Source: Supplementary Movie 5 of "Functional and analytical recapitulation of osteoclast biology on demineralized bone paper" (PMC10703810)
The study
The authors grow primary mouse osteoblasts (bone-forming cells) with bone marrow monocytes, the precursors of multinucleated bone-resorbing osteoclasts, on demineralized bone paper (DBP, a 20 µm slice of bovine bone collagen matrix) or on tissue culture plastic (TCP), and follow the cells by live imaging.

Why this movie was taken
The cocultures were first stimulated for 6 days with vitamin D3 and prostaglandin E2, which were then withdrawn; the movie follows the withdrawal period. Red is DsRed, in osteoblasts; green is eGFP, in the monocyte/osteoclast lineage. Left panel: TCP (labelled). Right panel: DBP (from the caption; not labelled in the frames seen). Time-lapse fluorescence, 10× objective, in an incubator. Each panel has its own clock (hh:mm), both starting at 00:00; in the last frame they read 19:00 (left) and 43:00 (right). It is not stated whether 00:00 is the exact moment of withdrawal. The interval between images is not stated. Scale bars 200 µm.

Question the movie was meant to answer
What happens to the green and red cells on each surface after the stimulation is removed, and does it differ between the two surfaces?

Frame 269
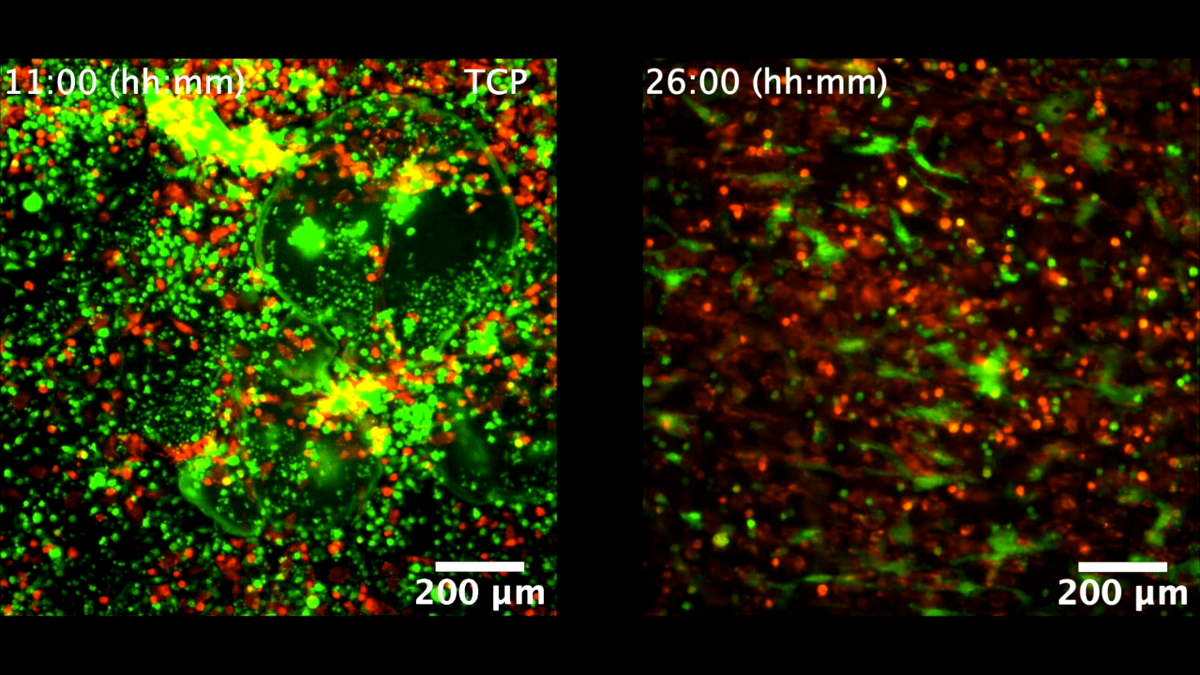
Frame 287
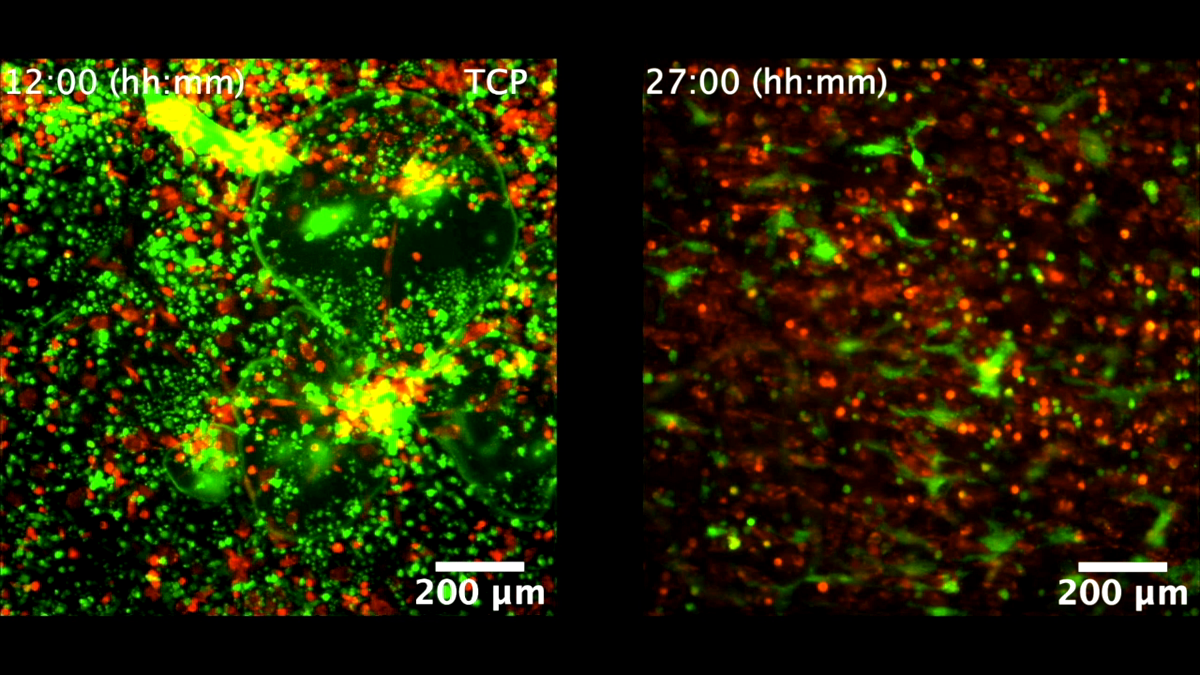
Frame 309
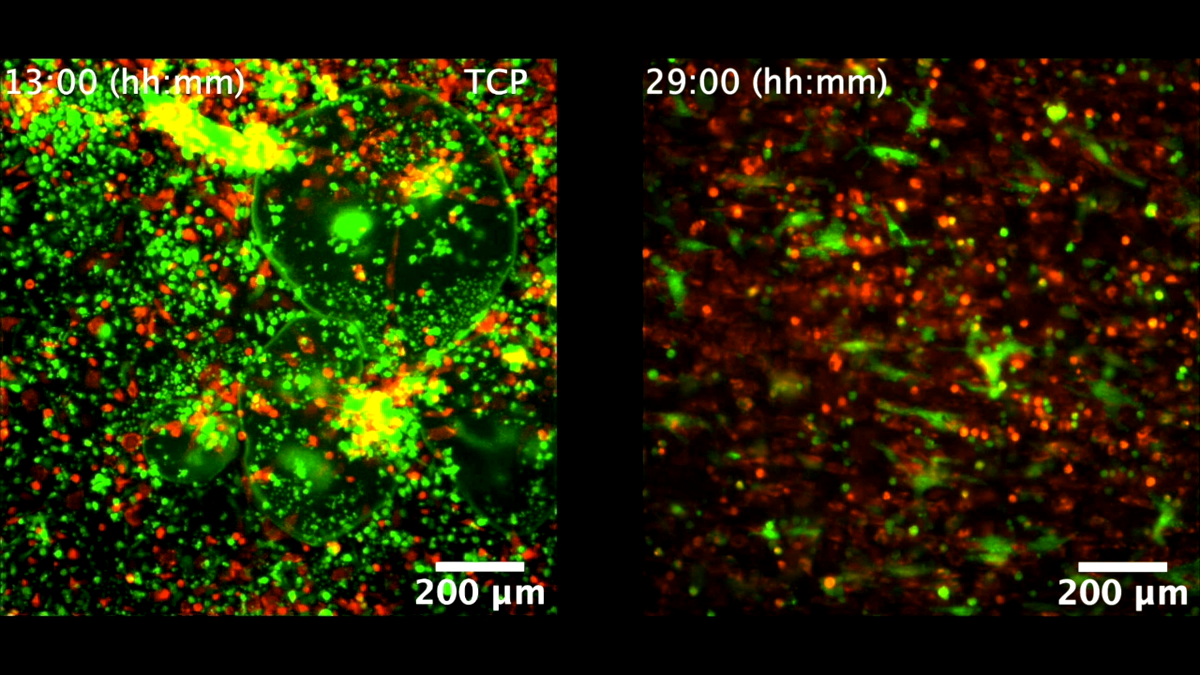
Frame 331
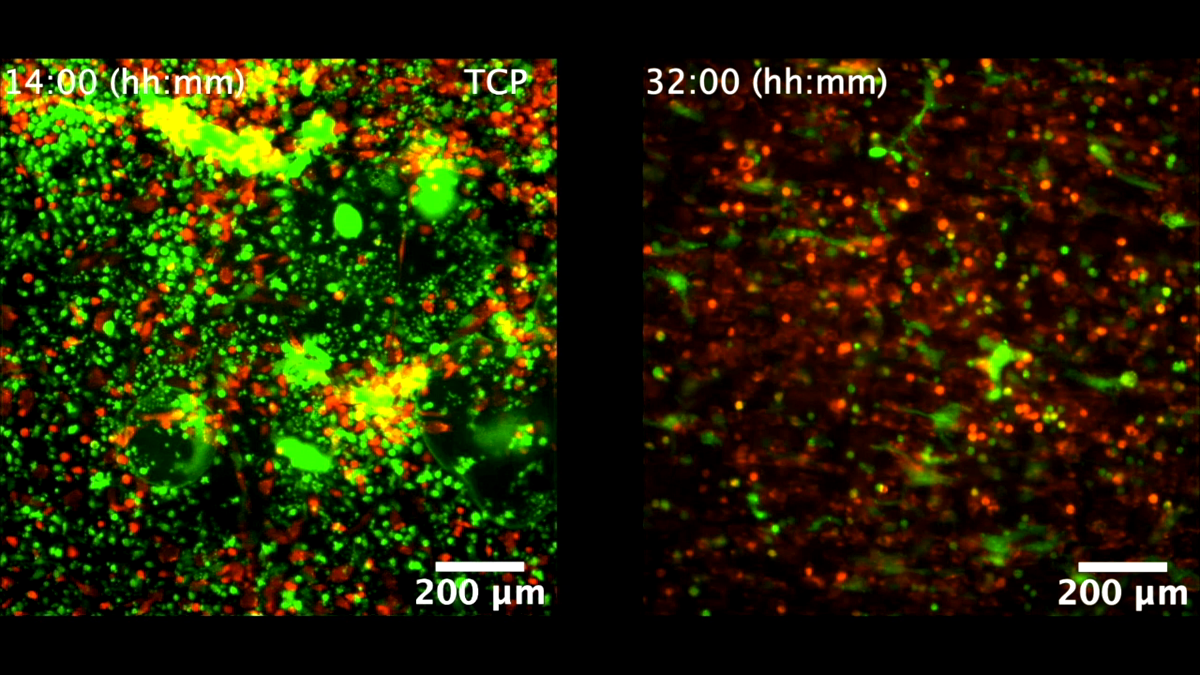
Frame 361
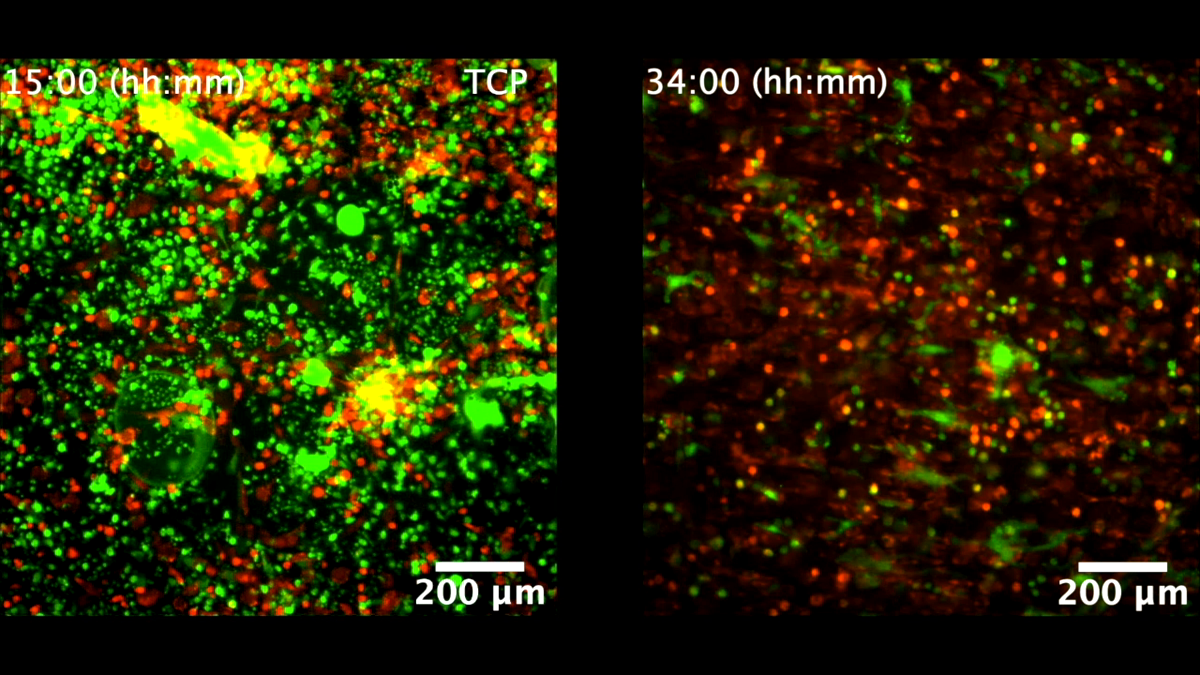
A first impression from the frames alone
Two giant osteoclast-like cells collapse together within an hour of their rims meeting. Seen: the lower disc grows a continuous rim that reaches the joined disc by 13:00, with both outlines still distinct. By 14:00 both have lost their whole rims and become dense masses. Inference: contact may have triggered the loss, through a failed fusion, a calcium or ATP signal, or pulling through shared attachments. A common cue or local detachment of the layer remains possible. The contact just before collapse makes a specific hypothesis out of what the notes treat as shared timing. It rests on one pair, sampled hourly.

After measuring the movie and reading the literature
Touching giant bone-eating cells: joint collapse probably coincidence
Two touching giant bone-resorbing cells on plastic collapse between the same two pictures, but they already touched for at least two earlier pictures and the other touching pairs in this field did not collapse together, so there is little reason to think that contact was the trigger.

The tests that would decide this cannot be run: there is one field of plastic after withdrawal, no bright field, no caspase or calcium signal there, and pictures at least an hour apart. What follows concerns one pair of cells.

Seen: on plastic, osteoclasts fuse into huge flat discs that later collapse. By eye, 7 discs collapse in this panel. The joined giant and the disc below it lose their rims in the same step, between pictures 13 and 14 of 20. A ridge score supports this: giant 25.4 to 18.4 (null 20.1 +/- 1.25), left arc of the lower disc 26.6 to 16.3 (null 20.9 +/- 2.2). One short arc of the giant never leaves its null, and a cruder score failed. Red sharpness at 14 is the lowest in the movie, but only slightly, and two nearby discs keep their rims, so a whole-field artefact is unlikely.

The claim that collapse followed the meeting of the rims fails. The lower disc already lies against the giant in pictures 11 and 12, so contact is at least two intervals old by 13. The hour is doubtful too. Fig. 6B shows this field at 0 and 40 h, matching by eye picture 1 and the last pictures, which gives about 2.2 h per picture. The authors' reply instead says plastic was faster; this conflict is unresolved.

Contact does not predict joint collapse in this field: 1 of 4 touching or apparently touching pairs collapsed in the same step. Two discs touched and joined to make the giant. The far-left disc bordered the lower disc and lived to picture 17. The right disc, its border partly hidden by a bright clump, went one step after the giant. In Movie 3 at least five giants stay rim to rim in the pictures sampled over 23 h, and touching giants persist or fuse in Movie 4; both are still stimulated, so they are partial controls.

Inferred: separate collapses that coincide (about 65%). With 5 to 7 collapses in 19 intervals, some shared interval is expected in 44-72% of cases. Against this, three neighbours go within two successive steps, so a local cue stays possible (about 20%). Contact triggering is about 8%, and no mechanism was tested. That these are apoptotic deaths is also inferred.

The source paper already reports that giants on plastic fuse until apoptosis and die more after withdrawal, and culture-wide synchronized waves of osteoclast death are known (PMC2330067). What is left is a single local coincidence, and a reason to check the movie's plastic clock before reading rates from it.

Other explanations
1. Local shared cue or mechanical pull round the yellow clump (about 20%). For: giant, lower and right go at 13->14->15. Against: far-left, which bordered the lower disc, lasts until 17->18; small cells and red cells remain. Not tested: adhesion, tension, medium.
2. Contact-triggered collapse by calcium, ATP or failed fusion (about 8%). For: the pair touches and goes in one step. Against: contact is at least 2 intervals old; 3 of 4 touching pairs in the field did not go in the same step. Mechanism wholly untested.
3. The pair fused between samples and died as one cell (about 5%). For: neighbouring discs join earlier in this movie. Against: a rim still separates them at 13; the step is unsampled.
4. Focus, layer lifting or splice artefact (about 2%). For: red sharpness is at its lowest value at 14 and correlation dips. Against: the changes are small and two nearby discs keep rims. Local peeling remains possible.

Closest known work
PMC10703810 (source, opened by passages): same field and condition; giants on plastic fuse until apoptosis and die more after withdrawal. Differs: no pair timing or contact analysis.
PMC2330067 Akchurin 2008 (opened), nearest outside paper: synchronized waves of osteoclast formation and death in culture over days. Differs: population counts, not neighbouring cells at hourly scale.
PMC3349023 Jansen 2012 (opened): live imaging on plastic of contact, fusion, fission, and rounded, partly detached cells that re-attach. No joint collapse in the passages read.
PMC7938889 (opened): fission, recycling and laser-induced apoptosis in vivo. PMC6221100 (opened): contact modes before fusion. Neither reports death after contact in the passages read.
Left as new: only that two, possibly three, neighbours went within two sampling intervals, once.

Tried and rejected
Simple ring contrast: too noisy, did not find the giant's loss; replaced by the ridge score, in which one short arc still fails. Phase correlation: no usable peak. Haze maps: qualitative only. First contact at 13:00: rejected by images 11 and 12. Global focus or lifting: judged unlikely, not wholly excluded locally. Hourly sampling at face value: doubtful. Movie 10 as caspase check: DBP only.

